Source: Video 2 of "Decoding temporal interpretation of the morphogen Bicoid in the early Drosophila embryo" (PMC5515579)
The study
The authors fuse the light-sensitive protein CRY2 and mCherry to the morphogen Bicoid (CRY2::mCh::Bcd). The fusion supports transcription in the dark, and blue light is used to switch off Bicoid-dependent transcription at chosen times in early Drosophila embryos.

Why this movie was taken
It applies the blue light to only one lateral side of a living embryo, leaving the other side as an internal comparison. The embryo expresses CRY2::mCh::Bcd and the membrane marker Gap43::mCh (greyscale), which outlines cells. It was mounted in nuclear cycle 13 on a custom light-sheet microscope. From 5 min after the start of cellularization, one side was exposed to a 488 nm laser for 20 min, from its surface to 70 µm deep; the whole embryo was recorded with 561 nm light, which does not trigger the tool. Four panels, top to bottom: non-illuminated lateral side, illuminated lateral side (green label), ventral, dorsal. Frames are 30 s apart; the printed clock runs from 0 to 49 min. No scale bar.

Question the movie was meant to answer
How does tissue morphogenesis on the illuminated side compare with that on the non-illuminated side of the same embryo?

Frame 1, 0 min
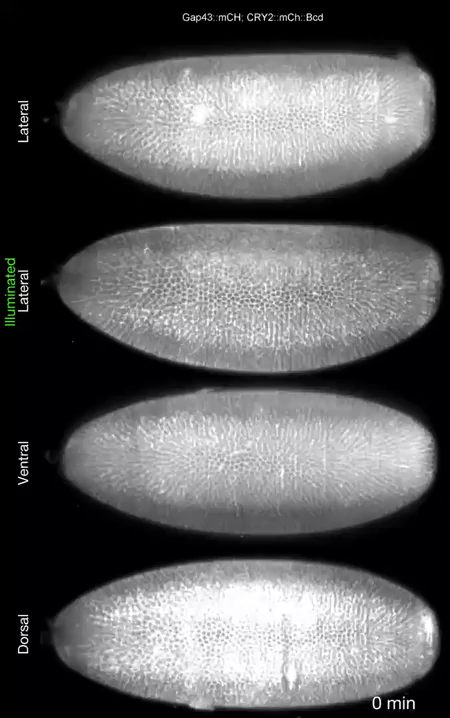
This Drosophila embryo is a blastoderm, a single layer of several thousand cells being built around a yolk core as membrane grows inward between the cortical nuclei. Gap43::mCh marks that membrane, so most of the contrast here is cell outline; the mCherry on Bicoid shares the channel and cannot be separated by eye. Bicoid is made from maternal mRNA at the anterior pole, probably the tapered end here, and its gradient normally activates gap genes such as hunchback. These feed into pair-rule genes, including eve, which place the cephalic furrow and orient the cell intercalation of germband extension. Ventral furrow formation depends mainly on the separate Dorsal–Twist–Snail pathway.

Blue light makes CRY2-tagged Bicoid transcriptionally inactive, so lighting one flank asks whether its cells still need Bicoid during cellularization, and whether each side reads its patterning locally.

At this moment the embryo has not begun gastrulating. Small, fairly uniform polygonal cells tile both flanks, with no cephalic furrow on either, no ventral furrow along the midline and no dorsal folds. The two flanks match in morphology, which gives a baseline but says nothing yet about gene expression. Brightness differences between views probably reflect uneven imaging rather than Bicoid levels.

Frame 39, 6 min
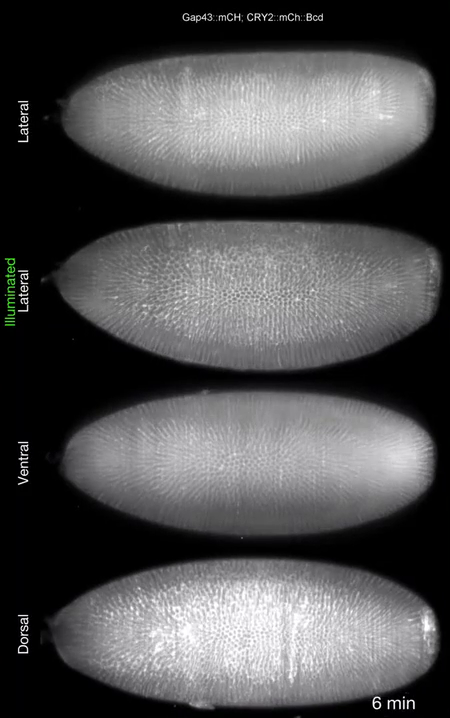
The embryo is still cellularizing: neighbouring cells are being separated by lateral membrane that deepens toward the yolk. Gap43::mCh shows the coarse, bright surface texture giving way gradually to finer, straighter walls, most clearly where the blastoderm curves away and cells are seen obliquely. This fits columnar cells lengthening, probably as vesicle delivery and unfolding of surface membrane supply the growing walls, as known from other studies of cellularization. Furrow depth is not directly visible, though, and bleaching could explain part of the dimming.

Both flanks make this change, with no lag I can see on the illuminated side, and cells there keep a regular polygonal packing. Wall building therefore seems to tolerate the local treatment so far, as expected if it needs no ongoing positional input from Bicoid. The clock's alignment with the 20 min light exposure is not shown. No cephalic, ventral or dorsal fold has appeared, so any patterning difference between flanks has not yet become a difference in shape.

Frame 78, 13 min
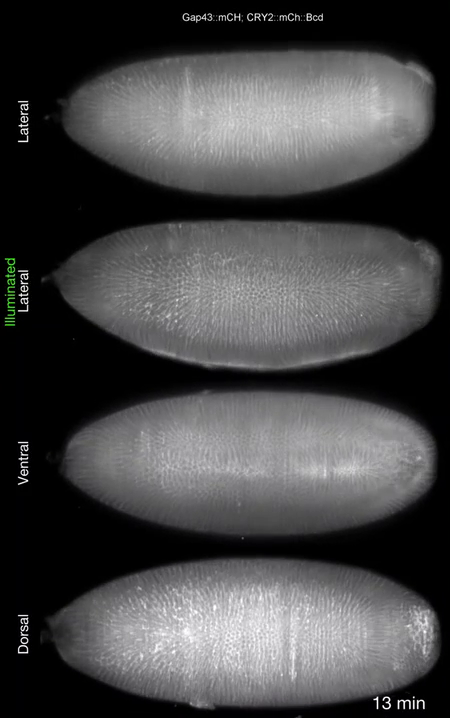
The embryo is now beginning gastrulation, and its first movements come from ventral and posterior cells. From about 9–10 min the ventral surface flattens in profile and Gap43::mCh brightens along it; by 13 min the signal has gathered into an irregular streak along the ventral midline. This fits prospective mesoderm cells constricting their apices, probably through Twist/Snail-driven Fog and T48 signalling to Rho and myosin II, although no deep ventral furrow is visible yet. Over the last few minutes the pole-cell cluster has moved onto the dorsal side of the blunt end, probably carried by the posterior midgut primordium as its cells begin to constrict under terminal Torso signalling. The pole cells also confirm that the tapered end is anterior.

Both programmes are largely Bicoid-independent, so their onset is a shared clock for the two flanks. The flanks still look alike. The non-illuminated side has a faint transverse line near the expected cephalic furrow position, but it was present at 6 min and has not clearly folded.

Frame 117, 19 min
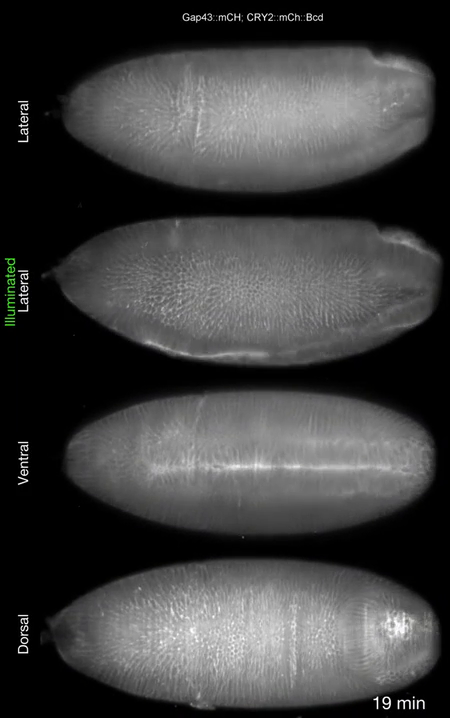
The two flanks are now diverging: cells on the non-illuminated side have begun to form a cephalic furrow, while those on the illuminated side have not. A faint oblique crease starts at about 14 min on one side only of the ventral view; from 16–17 min a matching Gap43::mCh line appears in the non-illuminated anterior flank and sharpens. It lies just behind the faint line I noted earlier, which stays put and so is probably not the furrow. In wild type, overlapping Eve and Buttonhead select the initiator cells, which shorten and sink inward (PMC12527948); the lit cells probably lost that Bicoid-dependent input. Gastrulation normally starts about an hour after cellularization begins, so the early 20 min exposure had probably ended before these movements, and a passing loss of Bicoid activity would have left a lasting gap in patterning. A delay or light damage remains possible, though the lit cells' packing stays regular.

Meanwhile, the mesoderm is internalizing: its irregular midline streak narrows about twofold, to a thin seam by 18–19 min. The posterior midgut plate tilts further, carrying the pole cells forward dorsally and leaving a step in both lateral profiles. These movements argue against a general arrest of gastrulation.

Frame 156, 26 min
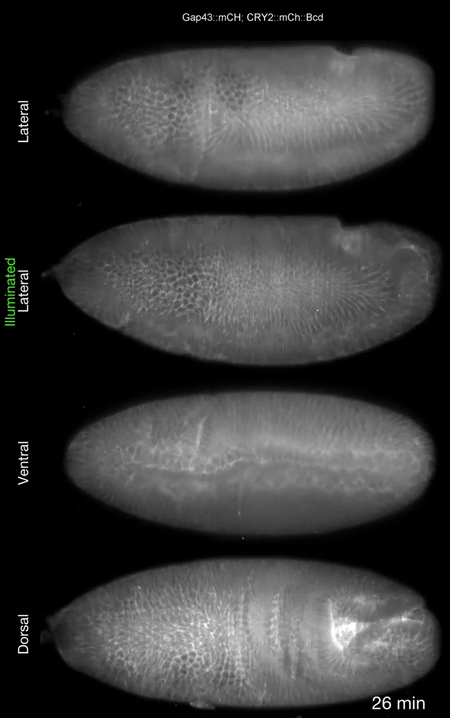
The cells of the non-illuminated flank have carried the cephalic furrow inward, while the illuminated flank still has none. The Gap43::mCh line is sharpest at 20–22 min, then broadens and fades, probably because the initiator cells sink deeper and the lips close over them. Near the same position on the lit side, short bright streaks at about 21–25 min, beside stretched cells, never become a cleft. Seven more minutes weaken the idea of a short delay. Ventrally the crease stops near the midline, so each side seems to read its patterning locally.

The germband is extending: the posterior midgut pocket deepens around the pole cells and carries them forward along the dorsal side. The control mid-trunk lengthens about 1.4-fold along the body axis from 20 to 26 min and narrows strongly, as convergent extension predicts; the lit mid-trunk lengthens only about 1.1–1.2-fold and narrows less, so its cells probably intercalate less. Dorsal transverse folds are emerging. The ventral seam fades and bends, perhaps from unequal pull by the one-sided furrow.

Enlarged cells appear in the head on both flanks from about 22 min, and just behind the control furrow from about 24 min. They are probably mitotic domains, whose cells round up apically to divide (PMC12527948), though no division is resolved yet.

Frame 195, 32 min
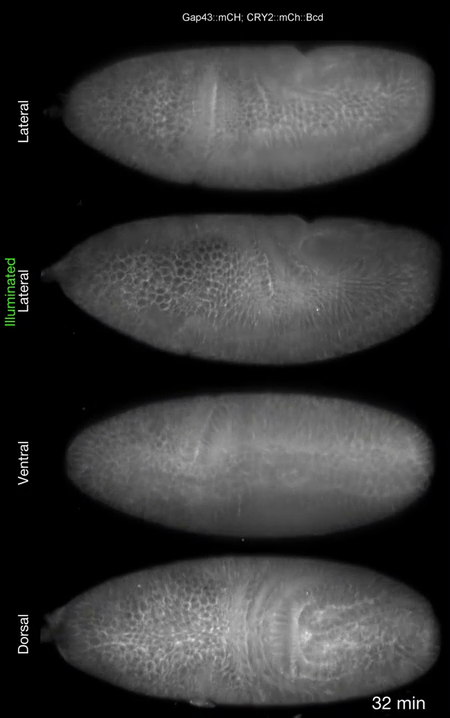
Germband extension is now compressing the dorsal tissue, while the cephalic furrow remains confined to the non-illuminated flank. The posterior midgut front and its notch in the dorsal profile advance by about a tenth of the embryo's length. The bright pole-cell area shrinks and dims, probably as the pocket encloses these cells, and the dorsal folds ahead crowd into closely spaced arcs. The flanks share this midline front but not the tissue stretch: the control mid-trunk lengthens about 1.3-fold over these six minutes, the lit one about 1.0–1.25-fold, least on its dorsal side.

On the non-illuminated side the furrow sharpens again at 31–32 min into a straight Gap43::mCh line, so its earlier fading was not simply progressive closure. The enlarged cells just behind it are replaced by fine, small ones between about 28 and 31 min, as expected if they have divided. On the lit side, large polygonal cells cover the unfolded region where the furrow should lie. Because the control had such cells on both sides of its furrow, they are more likely mitotic than cells left broad by a missing furrow.

A short crease appears near mid-embryo on both flanks at about 28 min, in line with the dorsal folds. It may be the lateral end of one of them, or germband-driven buckling; it is not a late cephalic furrow.

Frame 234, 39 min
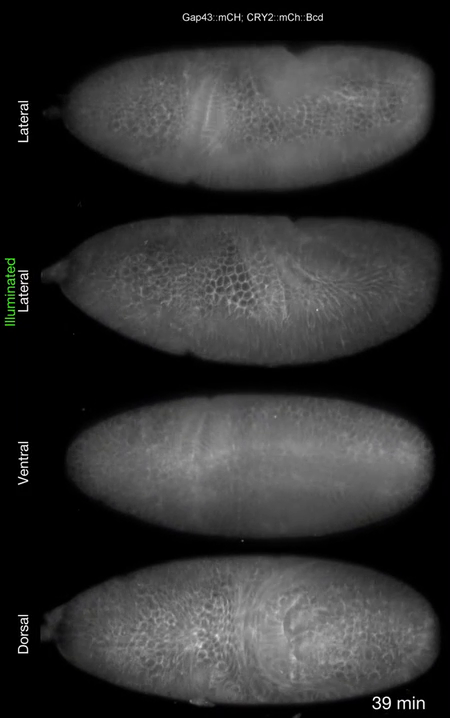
The germband front is advancing more slowly: the posterior midgut moves forward only about a third as far as in the previous interval, and its sharp dorsal rim rounds into a curved pocket. This could be the usual shift from the fast to the slow phase of extension. Weaker drive from the lit flank may add to it, because the lit mid-trunk still lengthens less than the control.

On the lit flank there is still no cephalic furrow. Enlarged cells become concentrated just ahead of the mid-embryo crease, while the large head cells give way to fine ones by 37–39 min. This fits a wave of mitotic domains. The crease shifts backward by about 3% of the embryo's length and extends ventrally, while its control counterpart does not grow this way, so compression probably deepens it where no cephalic furrow takes up tissue. Behind it, cells form radiating, stretched rows, whereas control cells at similar positions stay more compactly polygonal.

Control trunk cells also enlarge, from about 33–36 min, so enlargement is not special to the lit side. From about 34 min the control furrow gains parallel streaks, three by 36 min, perhaps folds or stretched cells of its lips. At 34–36 min a lengthwise line appears in the posterior control flank, probably where the amnioserosa is squeezed between the two limbs of the germband, as described in PMC11234378.

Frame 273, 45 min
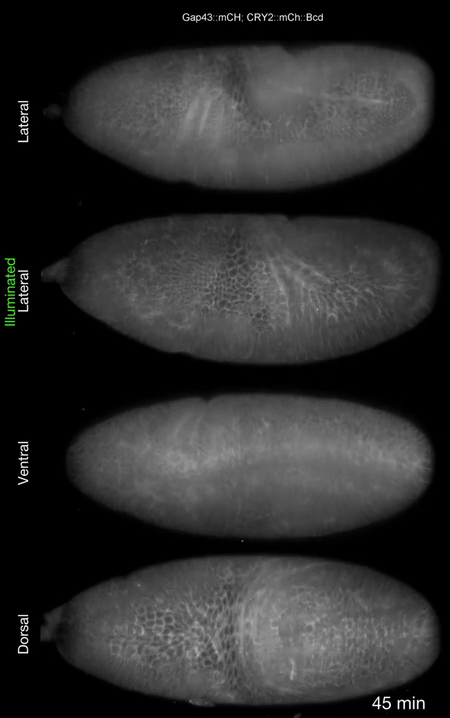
The midline front of the germband has nearly stalled, as expected for the slow phase: the posterior midgut creeps forward by only about 1% of the embryo's length, and its dorsal rim blurs, probably as the pocket closes over or deepens. Lengthening of the two mid-trunks is now small and similar.

The flanks accommodate extension differently. On the lit side, Gap43::mCh shows the mid-embryo crease becoming a fan of oblique ridges, with newly enlarged, stretched cells behind them. This is probably buckling of tissue that has no cephalic furrow to fold into, though misdirected intercalation could contribute, and the ridges running backward could be the amnioserosa margin. On the control side, the furrow persists as tilting parallel streaks, and the lengthwise line in the posterior flank grows longer, as expected if the amnioserosa is being drawn into a narrow strip.

On the lit flank, the large cells ahead of the crease are dividing: in the same patch of tissue the number of cell outlines rises about one and a half times between 39 and 45 min while its area hardly changes, and each outline shrinks. Spindles and individual cleavages are not visible. These are therefore mitotic domains rather than permanently broad apices. Another cluster of large cells lies in the anterior head; irregular bright membrane along the head's ventral edge is unexplained.

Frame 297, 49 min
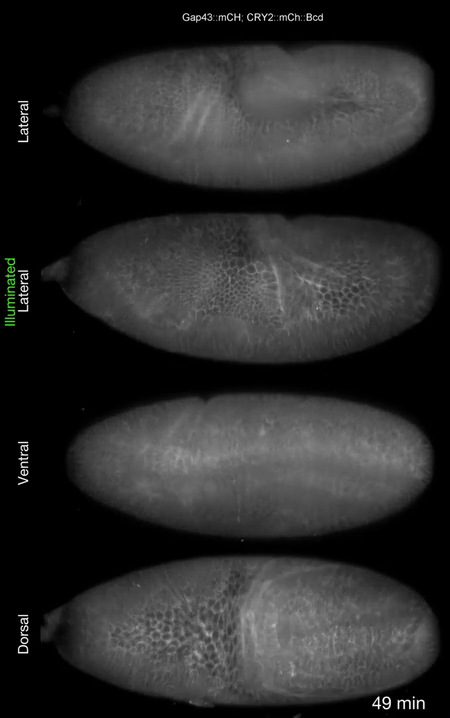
The germband front is almost stationary, so most of the remaining change is cells rearranging and dividing within each flank. On the lit side, the fan of Gap43::mCh ridges resolves into one sharp mid-embryo crease and a shorter oblique band. Stretched cells behind them become a cluster of large, rounded polygons. This suggests partly reversible buckling, perhaps relaxed as these cells round up for mitosis. Ahead of the crease, the large cells have nearly all given way to small ones: the followed patch now holds almost twice as many outlines as at 39 min, so this mitotic domain has largely divided.

On the control flank, the cephalic furrow remains as dim parallel streaks. The posterior lengthwise line fades beside enlarged, dark-centred cells. The lit oblique band lies at a comparable level beside similar rounded cells, so it may be the same amnioserosa margin in a distorted position rather than a second buckle.

The lit flank ends without a cephalic furrow, whereas the ventral profile keeps its one-sided notch. A persistent, side-restricted defect fits local loss of Bicoid-dependent patterning during cellularization better than delay. Shared gastrulation movements and continuing division argue against general arrest, but one embryo cannot exclude local light damage.

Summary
The Drosophila blastoderm turns positional information into tissue folding: Bicoid normally activates gap genes, which set the pair-rule pattern, while Dorsal–Twist–Snail and Torso signalling drive ventral and posterior invagination. From 0 to about 9 min, cells on both flanks were completing their walls and looked alike. By 13 min the ventral cells had begun gathering at the midline and the posterior midgut primordium was carrying pole cells dorsally; the mesoderm narrowed to a seam by 18–19 min. The non-illuminated side began a cephalic furrow at about 14 min ventrally and 16–17 min laterally; it sank inward by 26 min and remained as streaks at 49 min. The lit flank never formed one there. The germband front advanced along the dorsal side, slowed after 32 min and nearly stopped by 45 min, but the lit mid-trunk lengthened less than the control. A crease appeared near mid-embryo on both flanks at about 28 min; only the lit one grew, fanned into ridges and ended as one sharp crease. On both flanks cells enlarged in patches and then gave way to small ones, as mitotic domains do. Probably, blocked Bicoid-dependent transcription, largely over before gastrulation, removed the furrow cells' identity while leaving the other programmes able to run.

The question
The movie answers this partly. It is clear for the cephalic furrow: the non-illuminated flank forms one and the lit flank does not, as the lateral views from 19 to 49 min show, and the ventral view at 26 min shows the crease stopping near the midline. Ventral closure and posterior midgut movement proceed in the same embryo, so gastrulation was not arrested. Trunk extension also differs: from 20 to 26 min the control mid-trunk lengthens about 1.4-fold and the lit one 1.1–1.2-fold; from 26 to 32 min the values are about 1.3 and 1.0–1.25, and the lit side narrows less. The two views may not show exactly matching dorsoventral levels, and cell neighbour exchange was not counted, so weaker intercalation is likely but not shown. Gene expression is not shown, and one embryo without a CRY2-free illuminated control cannot exclude local light damage.

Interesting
1. The growing mid-embryo crease on the lit flank (28–49 min) may be compressive buckling where no cephalic furrow absorbs tissue. In btd and eve mutants, which lack this furrow, ectopic folds form beside mitotic domains about 20 min after gastrulation starts, and smaller ones occur in about 78% of wild-type embryos (PMC12527948); the timing here and the weaker control crease match this. It could instead begin as the lateral end of a dorsal fold. Confidence is moderate. Test: block germband extension or mitosis and see whether it still grows.

2. Division runs in waves on both flanks, with a different layout. On the lit side enlarged cells occupy the head at 26 min, gather ahead of the crease at 39 min, where outlines then nearly double by 48 min, and appear behind it by 49 min; control cells just behind the furrow had already become small by 31 min. Lost Bicoid input may have shifted or delayed mitotic domains. Confidence is high for division, low to moderate for the shift. Test: image a histone marker and string expression on both flanks.

3. The one-sided furrow ends near the ventral midline, where the seam bends by 26 min, so half a furrow may form autonomously and pull unequally; unequal trunk extension could also bend it. Confidence is moderate for autonomy, low for pulling. Test: map Eve and Buttonhead on each side, then laser-cut the furrow and measure seam recoil.

